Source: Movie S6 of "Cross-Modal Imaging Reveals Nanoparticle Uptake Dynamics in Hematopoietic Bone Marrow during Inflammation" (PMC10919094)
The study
The authors inject fluorescent dextran-coated iron oxide nanoparticles (CLIO-AF647, about 77 nm) into the blood of mice with different degrees of inflammation, and follow them in muscle and bone marrow by MRI, fluorescence imaging and microscopy.

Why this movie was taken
It is one of six intravital movies comparing control, LPS and STZ+LPS mice at 10 min or 2 days after nanoparticle injection. This is STZ+LPS at 2 days: a Cx3cr1-GFP/+ mouse made diabetic with streptozotocin about 4 weeks earlier, then given lipopolysaccharide in a thigh muscle 1 day before and 1 day after the nanoparticles. Single panel, confocal view of marrow in the calvaria (skull). Green: Cx3cr1-GFP cells, mainly monocytes/macrophages. Red: CD31 antibody, blood vessels. White: CLIO-AF647 particles. Scale bar 50 µm; field about 425 µm wide. The clock runs from 00:00 to 04:49 and is marked "s"; its format (min:s or s and fractions) is unclear. The methods give 1.89 frames per second.

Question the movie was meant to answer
Where are the particles relative to vessels and green cells, and how, if at all, do they move?

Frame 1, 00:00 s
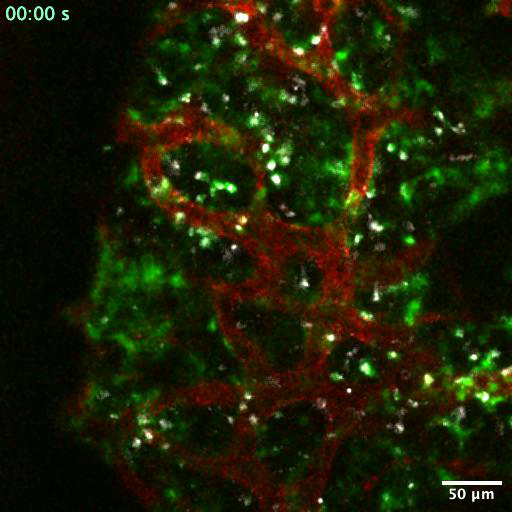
Living skull marrow is filmed here, where wide, thin-walled sinusoids drain blood through islands of blood-forming tissue. CD31 antibody outlines a branching, looping network of vessels, many about 20 µm across, with Cx3cr1-GFP monocytes and macrophages in the islands and against the vessel walls. In marrow generally, sinusoids let leukocytes enter and leave the blood, while macrophages beside them and sinusoidal endothelium capture circulating particles. Diabetes and LPS may alter both monocyte traffic and uptake; the movie asks where the nanoparticles reside after two days and whether they still move.

At this point most of the detectable CLIO has left the blood: the sinusoid lumens show no diffuse particle signal, and CLIO sits in discrete spots in the islands and along the walls. A single 77 nm particle is far smaller than these spots, several of which are micrometres wide, so they are probably accumulations packed in endosomes and lysosomes. Many coincide with GFP-positive cells, including a row of bright bodies beside a sinusoid loop, which fits phagocytic uptake, although overlap in one optical plane cannot prove it. Other clusters lack obvious GFP and may lie in GFP-low macrophages, other phagocytes or endothelium. One frame cannot tell settled carriers from crawling or circulating ones.

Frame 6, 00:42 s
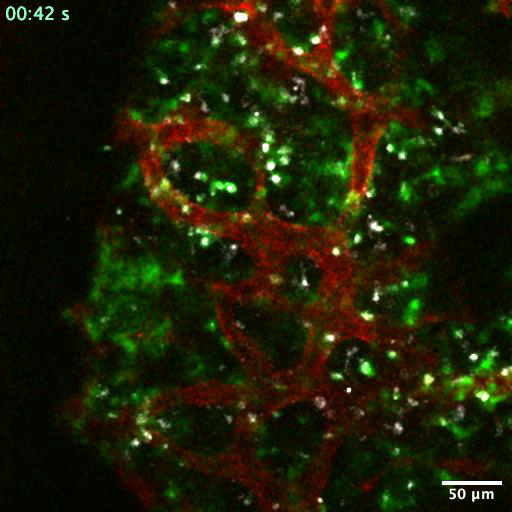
The marrow now separates into two CLIO pools: a large settled one and a small one travelling inside the sinusoids. Nearly all clusters in the islands hold their places, including the row beside the sinusoid loop and the GFP-bright group inside it, as expected of resident phagocytes storing particles.

Within the wide sinusoid junction, compact spots carrying both GFP and CLIO now advance in steps. From 00:25 one moves in from a side branch, about 15 and then 18 µm per frame, to lie beside the small central island at 00:42. Another steps about 15 µm away from the loop's outlet by 00:34, and a similar spot sits at the junction's far edge at 00:42. If these are single cells and the clock reads min:s, they travel at about 2 µm/s or somewhat faster, whereas red cells in calvarial sinusoids run at 100–300 µm/s (PMC7156750). At roughly 5 µm they are probably particle-laden monocytes rolling on endothelium or carried in slow flow, though identities are inferred and cell-associated aggregates remain possible.

Other carriers hold on. A spot at the loop's bend, present by 00:25, shifts only a few micrometres by 00:42, and one stays near the outlet, perhaps adherent cells. Free CLIO has largely gone from the blood, but some apparently still circulates in cells.

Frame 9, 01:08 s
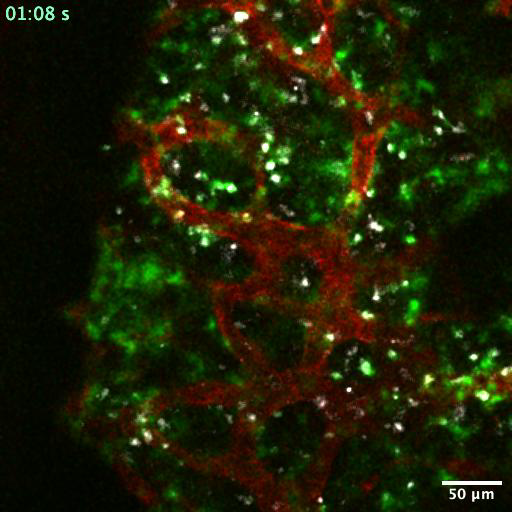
Particle-carrying cells in the sinusoids now seem to move at different speeds, from passing through to holding on. In the wide junction, both spots noted at 00:42 are gone and others appear only briefly, leaving none bright by 01:08. This turnover fits monocytes carried in the blood, rolling, or passing through the focal plane.

The loop's bend becomes a branching point for this traffic. At 00:51 three spots carrying GFP and CLIO lie there, including one at the site held since 00:25. In the upper limb, the leading spot advances in short steps, about 14 µm along the vessel by 01:08. If this is one cell and the clock reads min:s, it moves at just under 1 µm/s, far slower than freely flowing blood cells, so it is probably rolling or crawling on endothelium. LPS could favour such contact by raising adhesion molecules, but this movie cannot test that. The spot at the held site stays until 00:59 and is gone by 01:08. Carriers meanwhile appear at the start of the lower limb at 00:59 and farther along it at 01:08, so some cells may take the other route, although none can be followed between them.

The cell near the loop's outlet stays put, supporting adhesion, and the island clusters remain settled.

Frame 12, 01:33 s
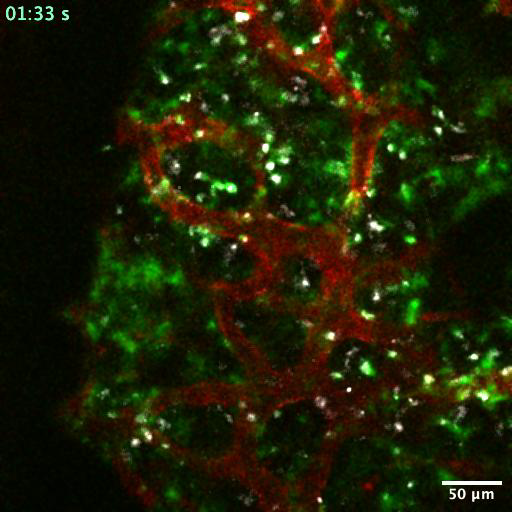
Carriers on the sinusoid walls now appear to alternate between moving and holding on. The cell in the loop's upper limb advances about 12 µm by 01:16, then covers only about 3 µm by 01:33, as expected of a leukocyte tightening its grip on endothelium, though slower local flow is possible. In the lower limb, a GFP- and CLIO-bearing spot holds until 01:16 and then seems to let go: by 01:25 a dimmer GFP-positive spot lies about 32 µm along the limb, and by 01:33 a bright one sits about 24 µm beyond it, where the limb opens into the junction. If this is one cell, it slipped along at about 3–4 µm/s. The outlet cell still holds.

In the straight vessel beyond the islands, a CLIO-rich, GFP-poor body seems to move about 45 µm toward the junction by 01:25, slowing before it is lost. Its clumped CLIO suggests endosomes within a cell, perhaps a GFP-low monocyte or neutrophil. If so, mobile carriers are not all GFP-bright, which broadens the earlier monocyte reading.

Speeds near 1–4 µm/s assume a min:s clock, which its even steps of about 8.5 s across the minute support. Island stores remain settled.

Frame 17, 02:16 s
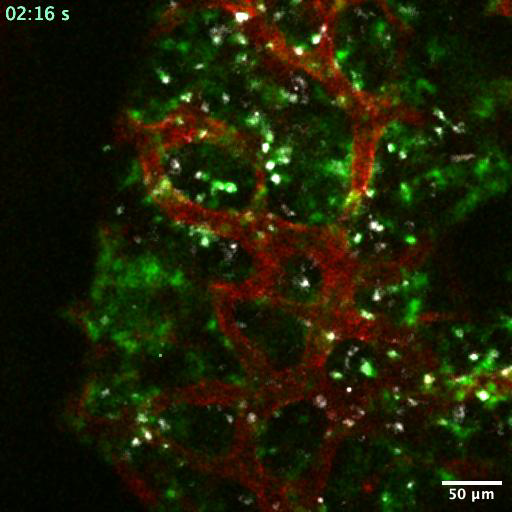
Two carriers on the sinusoid wall now show different phases of leukocyte–endothelium contact: one has nearly arrested and the other is crawling. The upper-limb cell, which earlier moved about 12 µm between frames, creeps only about 3 µm in these 43 s. This extends its slowing and suggests firm adhesion, probably through integrins.

Where the lower limb opens into the wide junction, a spot carrying GFP and CLIO leaves the wall region and advances about 14 µm into the junction in uneven small steps, dimming as though leaving the focal plane. Its speed, about 0.3 µm/s (near 20 µm/min), is close to the 9–17 µm/min of monocytes patrolling venules and the 36 µm/min in arteries (PMC5742122), and too slow for free blood flow; 43 s is too short to show true patrolling. By 02:16 a second spot appears just ahead of it, which could be another cell.

A new carrier also takes hold outside the loop. A CLIO-rich body with some GFP appears beside a lower vessel by 02:07, where there was none before, and creeps about 3 µm by 02:16. It may have been caught from the blood, though a focal shift is possible.

The outlet cell still holds, though it is fainter. The island stores remain fixed, so visible CLIO movement here fits transport by cells rather than free particles.

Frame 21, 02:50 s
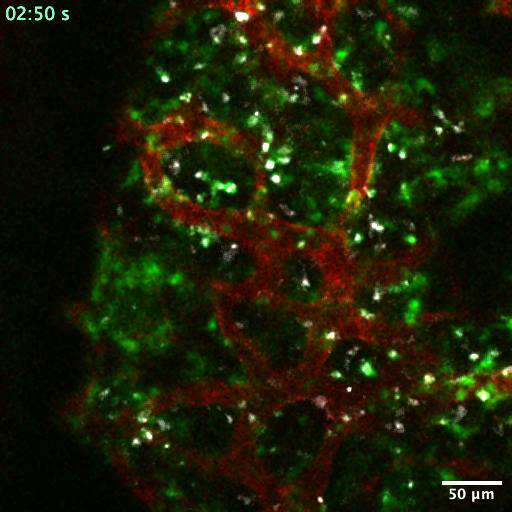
A carrier in the wide sinusoid junction now appears to switch from slow, wall-bound movement to a sudden release. By 02:24 a single GFP- and CLIO-positive spot lies just beyond the lower limb's mouth, where two were close together before. It creeps about 5 µm by 02:33 and only about 1 µm by 02:41. By 02:50 a similar spot lies about 23 µm farther across the junction, alongside the central island, and the original site is empty. If this is one cell, it covered that gap at about 2.7 µm/s or more, too fast for crawling, so it probably loosened its adhesions and rolled or was carried before slowing again. An exchange between two cells remains possible. This tempers the earlier crawling reading: contact here looks intermittent.

By 02:50 two dimmer, GFP-positive spots with little visible CLIO also lie in the junction, suggesting that not every monocyte passing through is heavily loaded.

The carrier beside the lower vessel does the reverse: it creeps about 5 µm by 02:33, then shifts less than 1 µm, as expected of a cell that has arrested. The upper-limb cell moves only about 2 µm over the whole interval, strengthening the case for firm arrest there too. The outlet cell and the island stores stay put.

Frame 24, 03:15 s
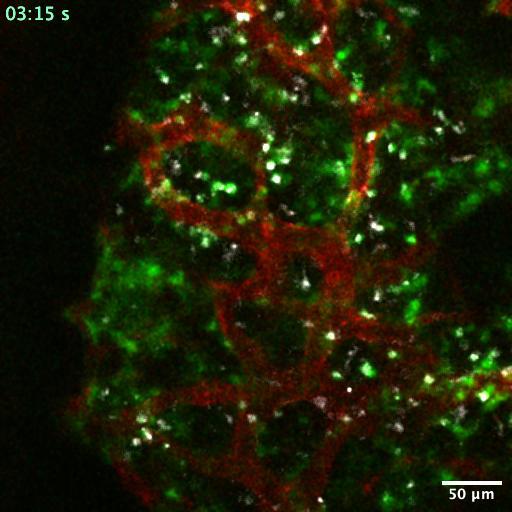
Adhesion to the sinusoid wall now looks reversible: the upper-limb carrier, which had nearly stopped, is missing by 02:58 and does not return. The earlier reading of firm arrest therefore needs softening. The cell probably released into the blood, although migration through the wall or a shift out of the focal plane would look the same. The carrier beside the central island also leaves its place by 02:58, when a fainter spot lies about 30 µm farther across the junction, consistent with onward transport.

New cells take up wall positions. Near the end of the lower limb, a GFP-bearing spot with some CLIO appears by 03:07 and advances about 8 µm by 03:15 toward the still-anchored outlet cell. At about 1 µm/s it is probably rolling, or creeping with brief slips. A CLIO-rich, GFP-positive body enters the straight vessel: by 03:07 it lies where a side branch and the top vessel meet, and by 03:15 it has moved about 14 µm down along the vessel wall, at about 1.6 µm/s. Nearby, a GFP-bright cell at the mouth of the top vessel, held through 03:07, shifts about 8 µm by 03:15, as if its grip is loosening.

The island stores remain fixed, so the turnover is confined to the sinusoids.

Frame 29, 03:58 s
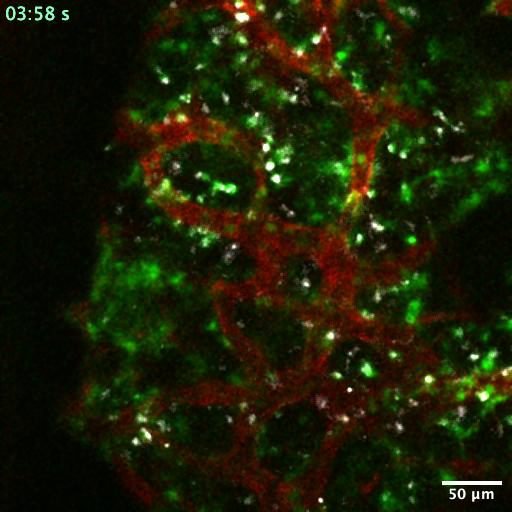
The loop's outlet now looks like a repeated stopping point for monocytes entering the wide junction. The newcomer that had reached the outlet is gone by 03:24, when a GFP-positive spot with little CLIO appears about 29 µm into the junction; by 03:32 a similar spot lies at its far side. A second cell probably repeats this route: a spot nears the outlet at about 1.5 µm/s between 03:41 and 03:49, then one appears about 27 µm beyond it by 03:58. Brief capture followed by rolling release would fit, though slower local flow could contribute and identities are inferred.

The CLIO-rich body in the straight vessel moves about 23 µm toward the junction by 03:24, then is lost. Another appears lower down at 03:49, and a CLIO-poor, GFP-positive cell follows by 03:58, so both vessels seem to feed the junction. In the wide vessel at the top of the field, CLIO-rich bodies show up for single frames at 03:41 and 03:58, so carriers pass there too.

In the upper limb, a GFP- and CLIO-positive spot, bright by 03:32, holds through 03:58 at a site where a fainter GFP-positive spot has been present all along. Renewed adhesion is likely, though the resident cell may have shifted into focus. The outlet cell persists but fades; island stores stay fixed.

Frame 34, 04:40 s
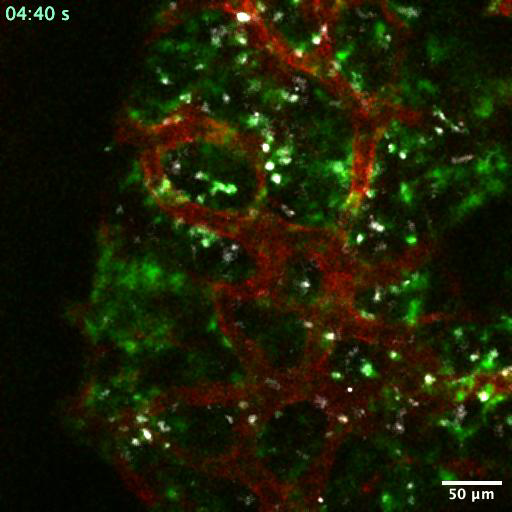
The loop and the wide junction now go quiet as wall-held carriers let go, while the wide vessel at the top of the field still carries CLIO. The upper-limb carrier that had held since about 03:32 is gone by 04:06, leaving the fainter GFP-positive spot that was there before it. A dimmer spot with GFP and CLIO then lies roughly 50 µm along the limb; by 04:15 that one is missing too. If they are one cell, it covered the gap at about 6 µm/s, fitting release into rolling or slow flow rather than crawling. The CLIO-poor cell in the straight vessel also leaves. Signal brightens about 30 µm nearer the junction at 04:06, perhaps the same cell pausing against GFP-positive cells already there.

In the top vessel, a CLIO-rich body appears by 04:15, advances about 10 µm by 04:23 and is gone by 04:32, a speed near 1 µm/s that again suggests contact with the wall. The lull is therefore local.

By 04:40 the wide junction holds no clear compact spot. Freely flowing cells could still pass unseen: at the 100–300 µm/s of red cells in calvarial sinusoids (PMC7156750) they would cross the field within the 8.5 s between frames. That spacing equals 16 acquisitions at 1.89 per second, further supporting a min:s clock.

The outlet cell remains faintly visible, and the island CLIO stores stay fixed, so the visible turnover remains within the vessels.

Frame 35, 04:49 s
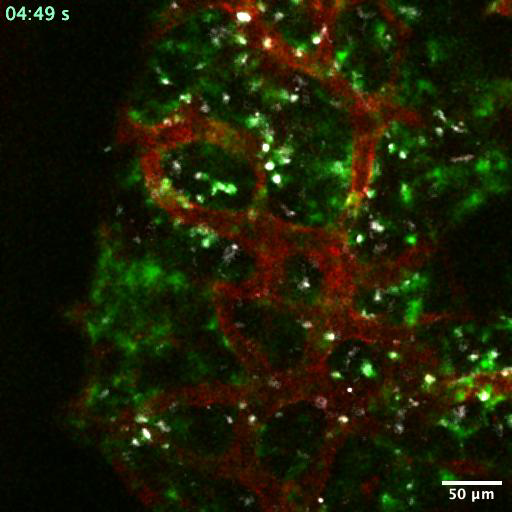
New carriers appear in two vessels, so traffic has not stopped even though the wide junction still lacks a clear compact spot. A compact, CLIO-rich body with little clear GFP appears within the wide vessel at the top of the field by 04:49. The bright body about 28 µm away has not moved, so it is not the source. The newcomer lies within about 5 µm of a faint, long-held CLIO spot, so a change of focus there is possible, but it is far brighter and is probably a GFP-low phagocyte slowing on the endothelium. In the loop's lower limb, a GFP-bright spot with CLIO also appears on the inner wall, beside GFP-positive cells already there, and probably marks a monocyte making contact. One frame cannot show direction or whether either adheres.

The faint outlet cell persists. The row of CLIO-filled bodies beside the loop and the GFP-bright group inside it remain in place, as they have for nearly five minutes; settled clusters across the field have shifted less than about 2 µm in that time.

Two days after injection, then, most visible CLIO sits in stationary stores, probably in phagocytes outside or against vessels, while a small fraction moves intermittently through sinusoids, probably inside cells. This movie alone cannot attribute that pattern to diabetes or LPS.

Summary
Marrow sinusoids carry blood through islands of blood-forming tissue, where phagocytes can take up and store circulating particles. Two days after injection, CLIO is mostly in discrete clusters, many overlapping Cx3cr1-GFP cells, with no evident diffuse particle signal in the lumens (00:00). These stores, including the row beside the sinusoid loop, shift less than about 2 µm by 04:49. Clock times are read as min:s.

A smaller, mobile pool lies within the vessels, probably inside leukocytes. One GFP- and CLIO-positive spot advances along the loop's upper limb from 00:51, slows sharply after 01:16, barely moves until 02:50 and is missing at 02:58. Others creep into the wide junction or seem to jump 15–50 µm between frames (00:25–00:42, 01:16–01:33, 02:50–03:58). These speeds, about 0.3–6 µm/s, are far below the 100–300 µm/s of red cells in calvarial sinusoids (PMC7156750). Stop-and-go movement fits adhesion, crawling and rolling on endothelium, although identities between frames are inferred. The junction is quiet by 04:40, yet CLIO-rich bodies pass or appear in the top vessel at 04:15–04:23 and 04:49.

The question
The movie answers this partly. It clearly shows CLIO in fixed clusters within the islands and along vessel walls, many overlapping GFP-positive cells and some without obvious GFP (compare 00:00 and 04:49). It also shows compact CLIO-bearing spots changing position inside sinusoids: in the upper limb at 00:51–01:33, in the straight vessel at 03:07–03:24, in the junction at 02:50 and in the top vessel at 04:15–04:23. Their size and slow, intermittent motion suggest transport by cells. It cannot prove that particles are internalised, distinguish all wall-bound cells from extravascular ones, or detect single particles and fast-flowing cells. Nor can it attribute the pattern to diabetes or LPS without the companion movies.

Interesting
1. The loop's outlet may be a preferred stopping point. One spot stays there, fading, and others appear to pause nearby before release (03:07–03:58). Local adhesion molecules or slow flow could explain this. Confidence is low to moderate. Faster imaging with flow tracers, before and after blocking VCAM-1 or integrins, would test it.

2. Mobile cells differ in load: some GFP-positive spots carry little CLIO (02:50, 03:58), while some CLIO-rich bodies show little GFP (01:16, 04:49). Carriers may include GFP-low monocytes or neutrophils, and CLIO-poor monocytes may have been released after particles cleared. Confidence is moderate for the difference, low for identity. Ly6C/Ly6G labelling and flow cytometry of blood and marrow would test it.

3. A CLIO-rich body appears beside a lower vessel at 02:07, creeps about 8 µm by 02:33 and then holds through 04:49. A carrier probably slowed and arrested, perhaps adding to the stationary stores; its creeping makes a simple focal shift less likely, though not excluded. Confidence is moderate for arrest, low for what follows. Longer z-stack imaging with photoconverted cells would show whether it crosses the wall.

